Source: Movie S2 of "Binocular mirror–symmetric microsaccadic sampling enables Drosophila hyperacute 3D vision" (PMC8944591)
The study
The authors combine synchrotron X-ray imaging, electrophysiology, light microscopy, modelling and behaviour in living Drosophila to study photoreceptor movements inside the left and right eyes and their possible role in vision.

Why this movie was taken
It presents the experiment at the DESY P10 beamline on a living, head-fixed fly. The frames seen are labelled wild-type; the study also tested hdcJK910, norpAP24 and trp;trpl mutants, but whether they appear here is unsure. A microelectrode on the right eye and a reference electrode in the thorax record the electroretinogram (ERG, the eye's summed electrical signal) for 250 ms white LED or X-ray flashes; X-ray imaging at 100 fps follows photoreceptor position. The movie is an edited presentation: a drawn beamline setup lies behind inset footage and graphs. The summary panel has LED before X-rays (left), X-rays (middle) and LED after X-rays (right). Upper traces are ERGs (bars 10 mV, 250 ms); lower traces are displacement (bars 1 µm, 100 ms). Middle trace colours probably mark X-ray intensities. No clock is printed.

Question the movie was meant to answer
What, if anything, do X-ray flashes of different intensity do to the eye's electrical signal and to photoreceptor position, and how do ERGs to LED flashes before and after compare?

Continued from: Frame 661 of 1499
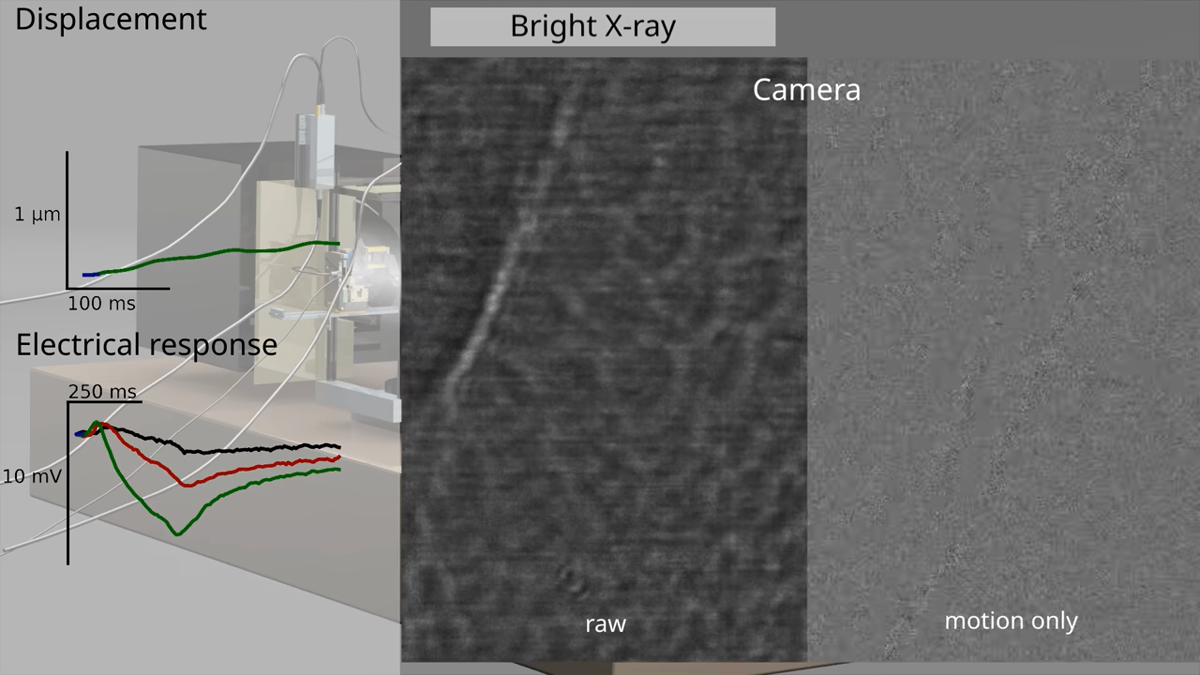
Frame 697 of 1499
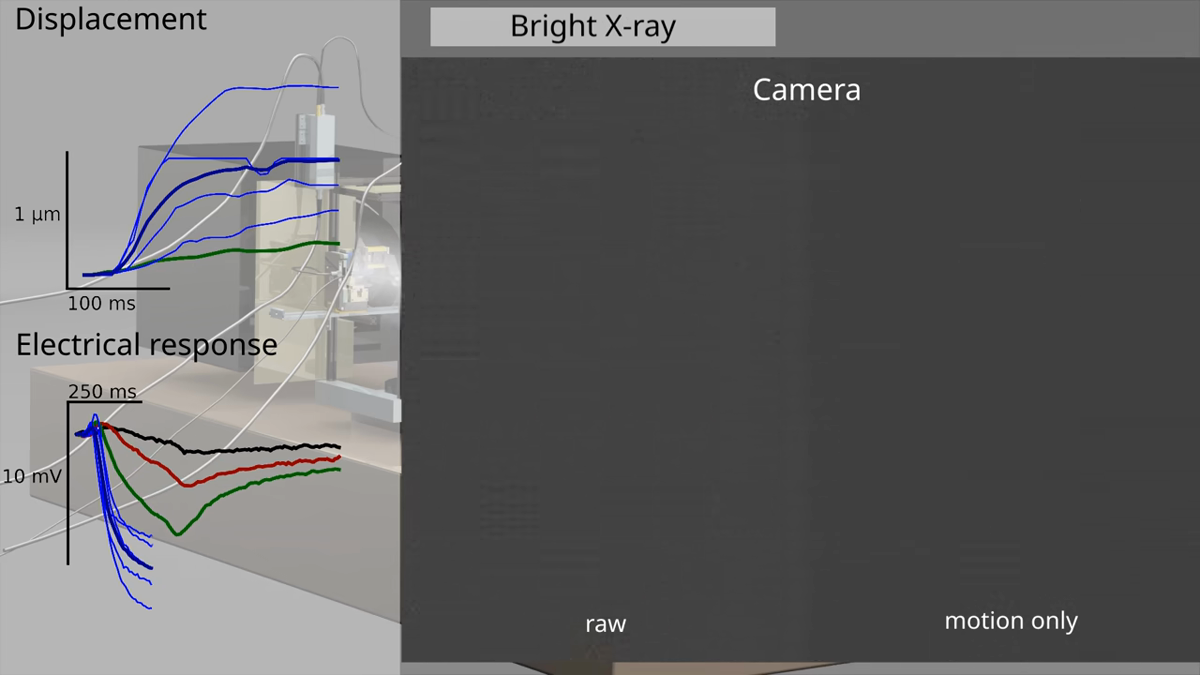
The photoreceptors answer bright X-rays with the largest electrical and mechanical responses so far. The average displacement stays nearly flat for about 30 ms, rises fast over the next 80–100 ms, then levels off near 0.84 µm, over three times the semi-bright movement. In the X-ray view the tissue itself now shifts slightly and progressively, by well under one image pixel, and faint fan-like bands mark what moved, so the plotted movement has some support in the image.

This delay and plateau suit phototransduction, with PIP2 cleavage contracting the microvilli until limited by the reaction or by tissue stiffness. Simple heating should begin at once and keep building. Eye muscles move the retina of head-fixed flies 10 to 100 times more slowly than photoreceptors twitch [PMC8894348], so they fit less well, though no test excludes them here. Individual recordings range from about 0.5 to 1.4 µm, all in one direction; one has an abrupt flat top and dip that may be a tracking fault.

After a brief rise, probably the lamina on transient, the average ERG plunges and then slows to about 8 mV below its start, exceeding the LED's sustained fall. It is still sinking when the X-ray view goes dark, so recovery and return movement remain unseen.

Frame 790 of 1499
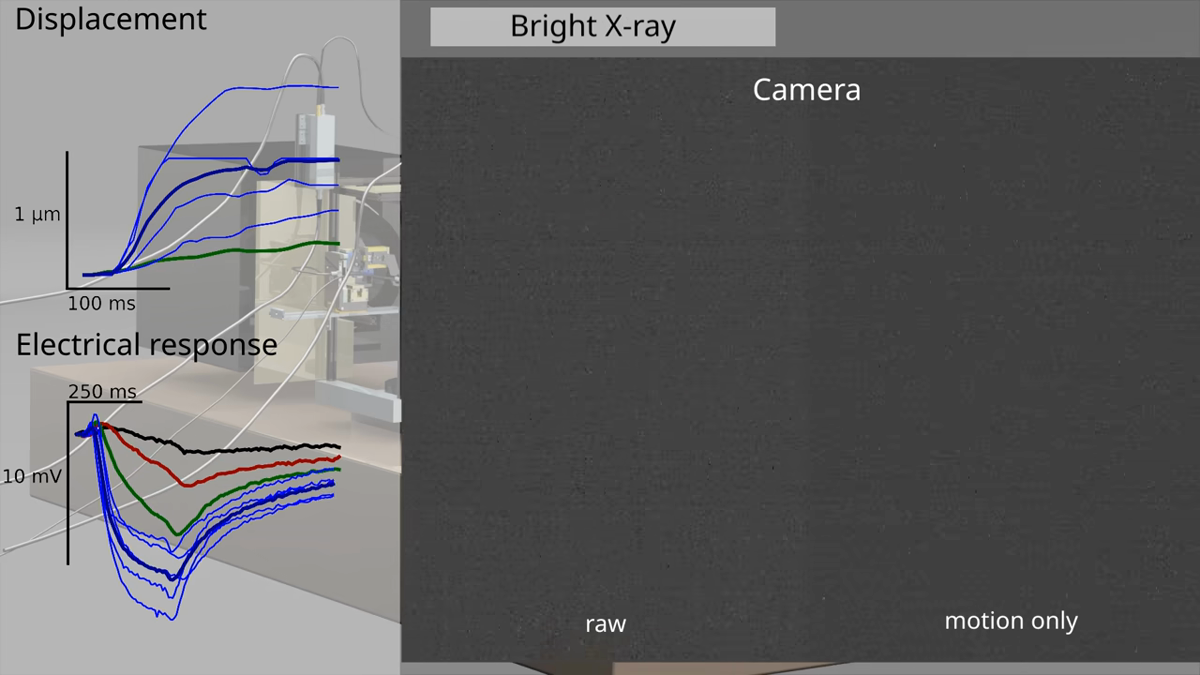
The photoreceptors reach their peak bright X-ray response and then repolarize, and the lamina now appears to answer flash end. After nearly levelling off, the average ERG makes a small extra dip of under 0.5 mV, bottoming about 9 mV below its start, roughly 270 ms after the decline began. Several individual recordings make this dip together, some by nearly 1 mV. That resembles a lamina off transient, smaller than the LED's, which strengthens the case that X-ray-driven signals cross the histamine synapse.

The average then regains about 3 mV in the first 100–130 ms, but much more slowly afterwards, and is still about 3 mV down half a second later, a larger residue than after semi-bright X-rays. Stronger phototransduction probably leaves more channel closure and ion rebalancing to complete, though injury cannot be excluded until the later LED test. Recordings spread over about 4 mV at the trough but converge to within about 1.6 mV.

Displacement gains no new data, so any return movement remains unseen.

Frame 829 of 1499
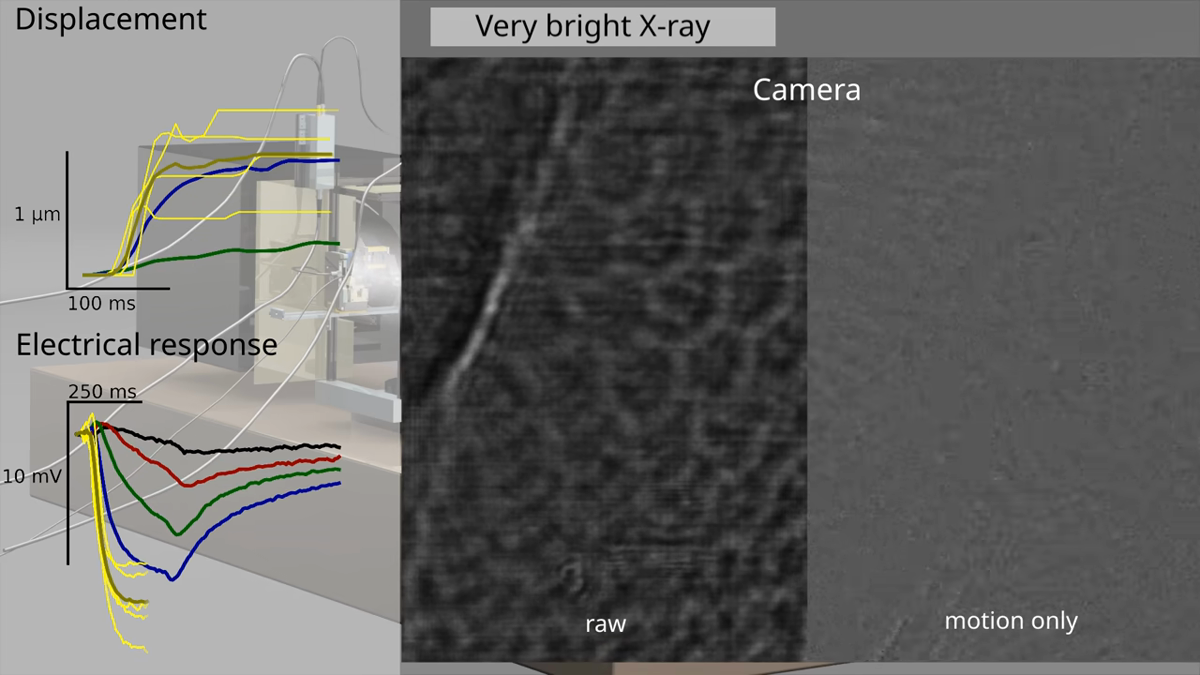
The photoreceptors respond to very bright X-rays faster and more strongly electrically, but their movement seems close to its limit. After a similar delay of about 30 ms, the average displacement does most of its rise in roughly 40 ms, about half the time taken under bright X-rays, then levels off near 0.9 µm, barely above the previous 0.84 µm. Faster PIP2 cleavage reaching the same microvillar or tissue limit would fit this. Heating should scale with dose, so it fits poorly; a saturating muscle twitch remains possible. Individual recordings plateau between about 0.45 and 1.2 µm.

The average ERG plunges after a brief rise, probably the lamina on transient, and flattens near 10.5 mV below its start, against about 8 mV at this stage under bright X-rays. TRP and TRPL current is therefore probably still increasing where movement hardly does.

The X-ray view now shows the movement itself. Beneath rounded, ommatidium-like outlines, a fan of long radial bands, probably the photoreceptor columns, shifts sideways by under one image pixel, starting after about 35 ms, almost complete by 100 ms and then held, in step with the plot. The shift differs across the field, so it is not simply the head or stage moving. Motion-only differences weaken as the tissue settles into its new position. The off response has not yet appeared.

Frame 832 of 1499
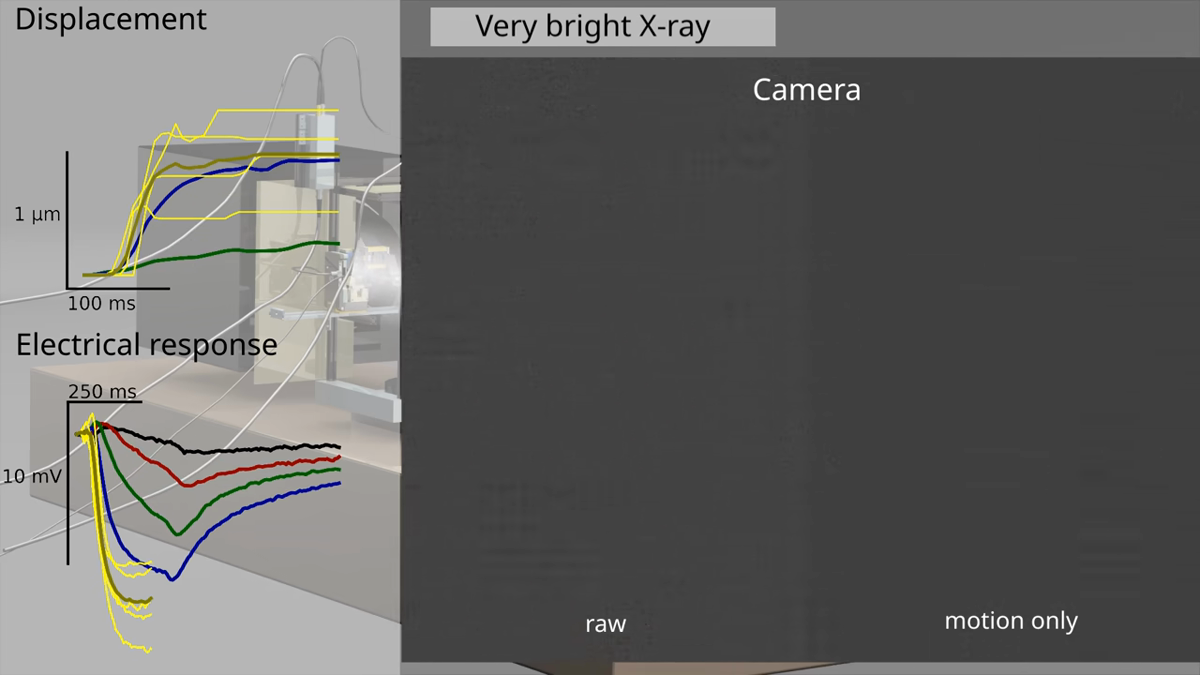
The photoreceptors hold their very bright X-ray response to the end of the imaging window, with no new movement or recovery. The average displacement stays near 0.9 µm throughout the last 100 ms or so, probably because microvillar contraction has reached a limit or is balanced by tissue stiffness. Individual recordings run dead flat or change in abrupt steps, so tracking may be too coarse to show a slow creep.

The average ERG also stays near 10.5 mV below its start, extended by only about 15 ms. TRP and TRPL current is probably near a steady level, with calcium-driven adaptation offsetting continued activation, though saturation would look the same.

The X-ray view goes dark before the plotted ERG reaches flash end: earlier ERGs turned upward about 80 ms later on this axis. The missing lamina off transient and repolarization are therefore still to come, and any return movement is again unseen.

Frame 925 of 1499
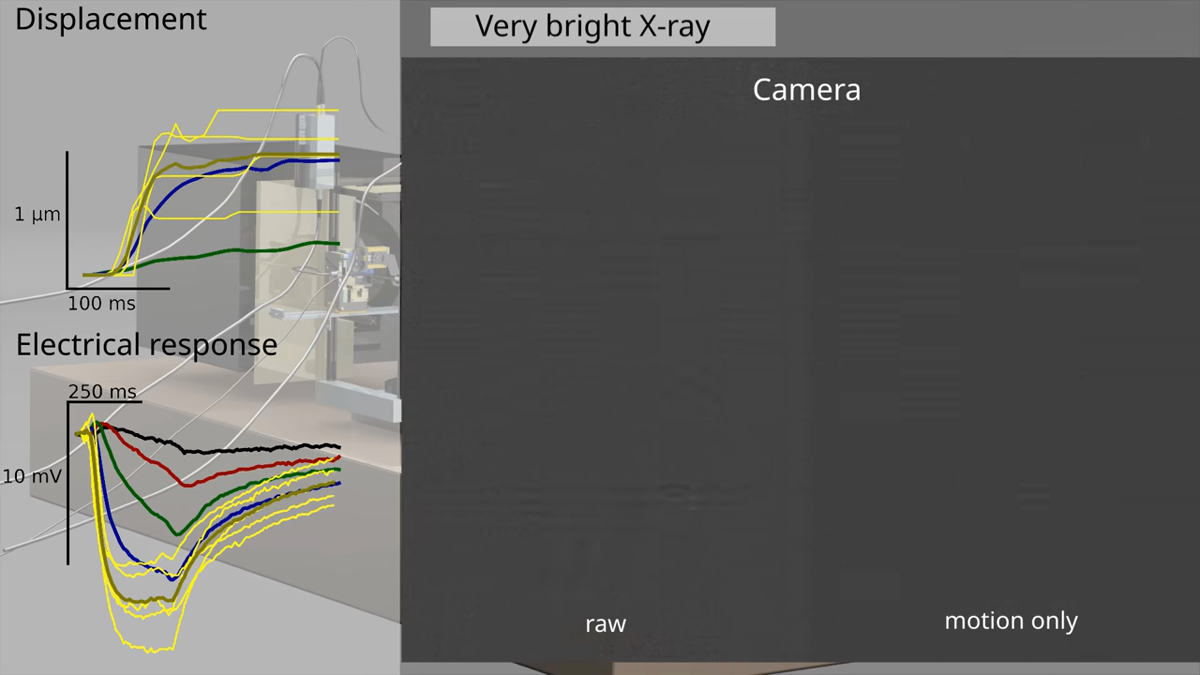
The photoreceptors sustain their very bright X-ray response until flash end and then repolarize, so even this dose does not lock them into depolarization. The average ERG stays near 10.5 mV below its start until it turns sharply, about 270 ms after the decline began. The last part is flat or slightly recovering, which suits calcium-driven adaptation balancing TRP and TRPL activation, though saturation is not excluded.

It regains nearly 4 mV in about 120 ms, then slows, ending about 3.2 mV down, almost on the bright-flash trace. The slow residue has thus hardly grown despite the larger peak, which gives no sign of added injury; the later LED test is still needed. Individual recordings end about 3 mV apart, more than after bright X-rays, so recovery varies.

A few recordings dip slightly before turning, but the average shows no distinct lamina off transient; the abrupt photoreceptor repolarization may mask it. Displacement gains no data, so return movement remains unseen.

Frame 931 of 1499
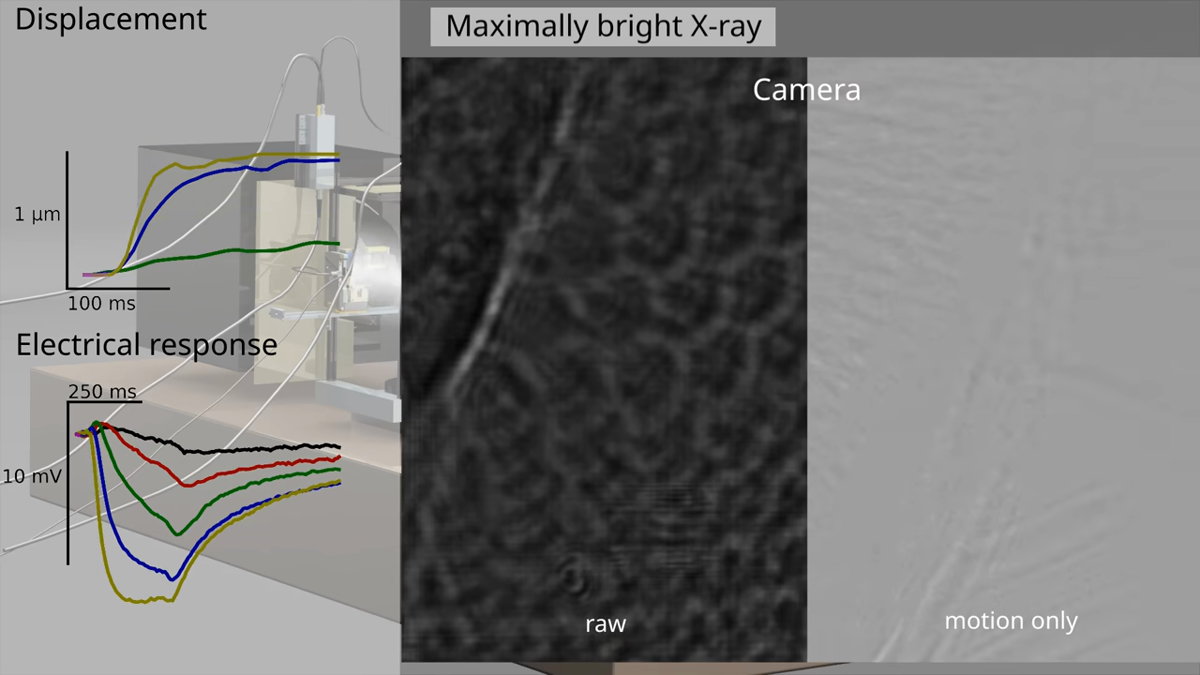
The eye has just entered the maximally bright X-ray flash and is still in its latent period. The displacement average covers only about 15 ms and is flat, and the short ERG average sits at its starting level. Even at this dose, activated rhodopsin must recruit Gq and phospholipase C before TRP and TRPL channels open or the microvilli can contract. The earlier movements also began only after about 30 ms, so the lack of response says nothing yet about its size.

The ommatidium-like outlines now form a clearer, roughly honeycomb array that holds its place. The broad motion-only difference in the first image fades as the beam image reaches full brightness, so that part is settling illumination. Fine radial streaks remain after the brightness has steadied. They cannot be movement yet, because the raw tissue has not shifted; if this view shows departure from an average position, they mark photoreceptors still at their starting place.

The test now is whether movement exceeds the near-0.9 µm plateau or only arrives sooner.

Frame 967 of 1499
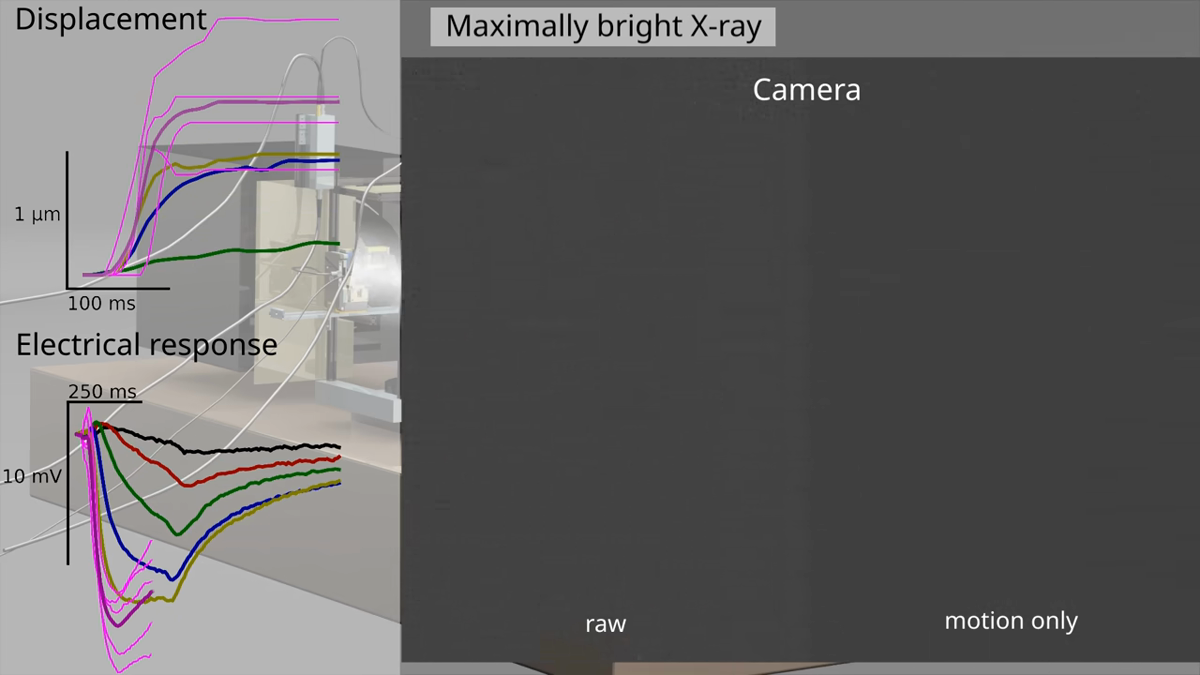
The photoreceptors give their largest mechanical and electrical responses under maximal X-rays, and the electrical one begins to decay during the flash. After about 30 ms, average displacement climbs mostly within 50 ms and levels off near 1.3 µm, so my earlier suggestion of a movement limit near 0.9 µm was wrong. One recording reaching about 1.9 µm inflates that average; the others plateau between roughly 0.8 and 1.3 µm, so the true gain may be modest. Faster, more extensive PIP2 cleavage would fit. In the X-ray view, the radial bands shift in the same short interval, by under one image pixel and unevenly across the eye, then keep their new position until the view goes dark.

After a brief on-transient-like rise, the average ERG plunges to about 12 mV below its start, then recovers some 2 mV by about 260 ms of recording, before the earlier flash-end turn. All recordings turn back, probably as calcium entry through TRP and TRPL channels adapts transduction. Tissue position holds while the ERG decays, in the image as well as the plot, so contraction probably does not simply follow channel current. In other work, photoreceptor contraction starts before the light-induced current and needs phospholipase C but not TRP or TRPL activity [PMC8945425]. The off response and any return movement are still unseen.

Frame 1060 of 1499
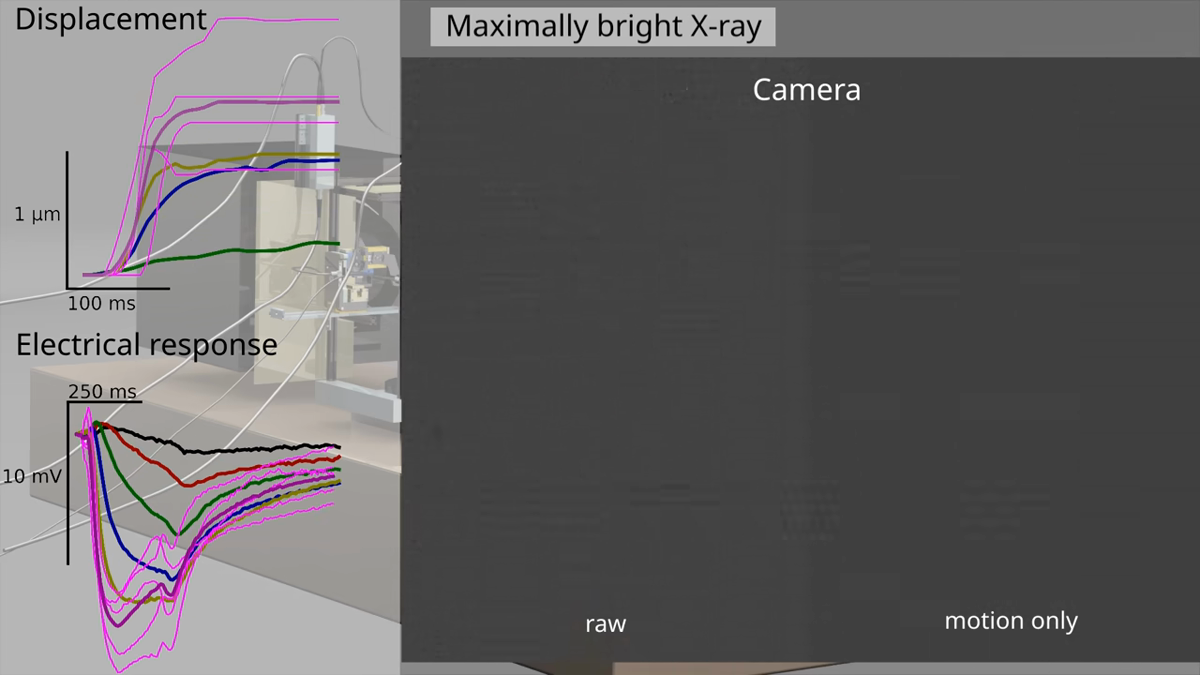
The photoreceptors repolarize after maximal X-rays, and the lamina now shows its clearest X-ray off response. During the flash, the average ERG recovers about 2.5 mV from its 12 mV trough, supporting adaptation. It then dips again by roughly 0.7 mV before turning up at the usual point. Most individual recordings share this dip, one by more than 1 mV, as expected when photoreceptor histamine release falls and lamina neurons rebound. It is still smaller than the LED's off transient. Strong repolarization alone therefore does not explain the missing dip under very bright X-rays, as I suggested.

The average regains over 4 mV in about 120 ms, then slows, ending about 2.7 mV down, slightly nearer baseline than after bright or very bright X-rays. The channels can still close, so there is no sign of dose-dependent injury in this recovery, although recordings end about 3.5 mV apart. Displacement gains no data, leaving return movement unseen.

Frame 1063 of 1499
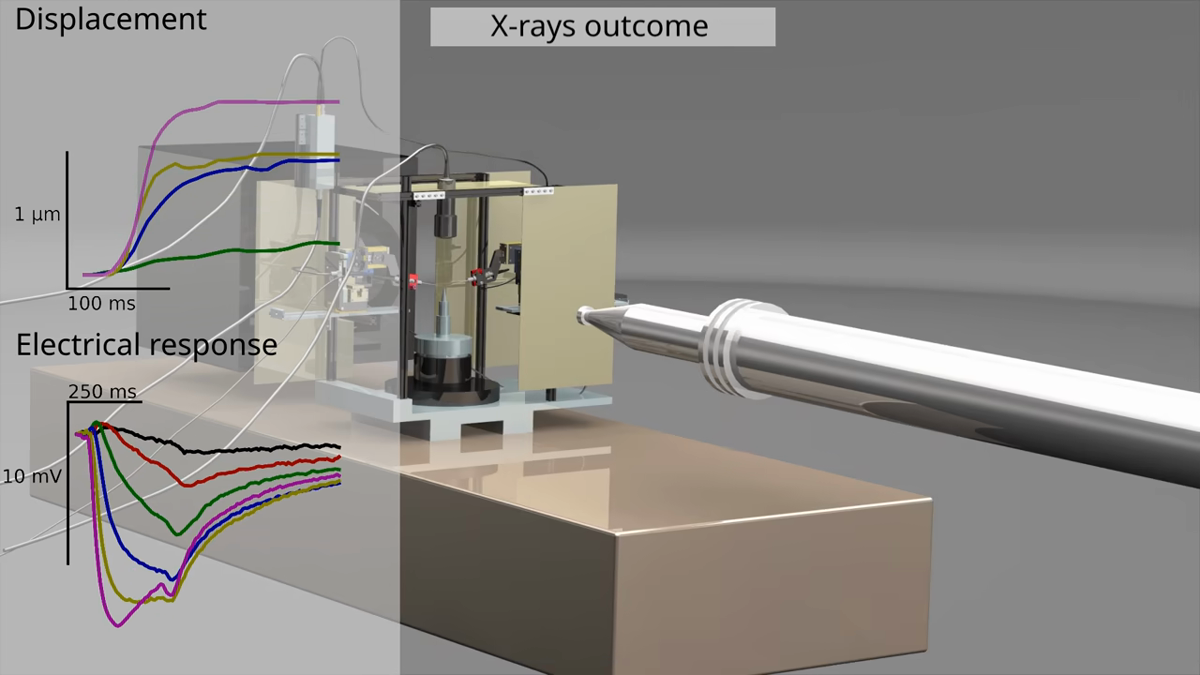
The eye gives no new response here, but with only the averages left on view, its photoreceptors show a graded reaction to X-rays. Peak ERG falls step up from about 1.2 to 3, 6.3, 9, 10.5 and 12 mV. The downstroke also starts earlier and steepens with dose, and the peak moves from flash end to roughly 100 ms into the fall at maximal intensity. That pattern suits phototransduction, with more rhodopsins recruiting phospholipase C sooner and calcium then adapting the TRP and TRPL response.

Movement does not scale with the ERG. From semi-bright to bright X-rays, displacement more than triples (0.23 to 0.84 µm) while the ERG grows by under half, and the next step barely adds movement. Contraction probably follows PIP2 cleavage and tissue stiffness rather than channel current, but intensities are unquantified and muscle remains possible.

The LED test that could reveal injury is still to come.

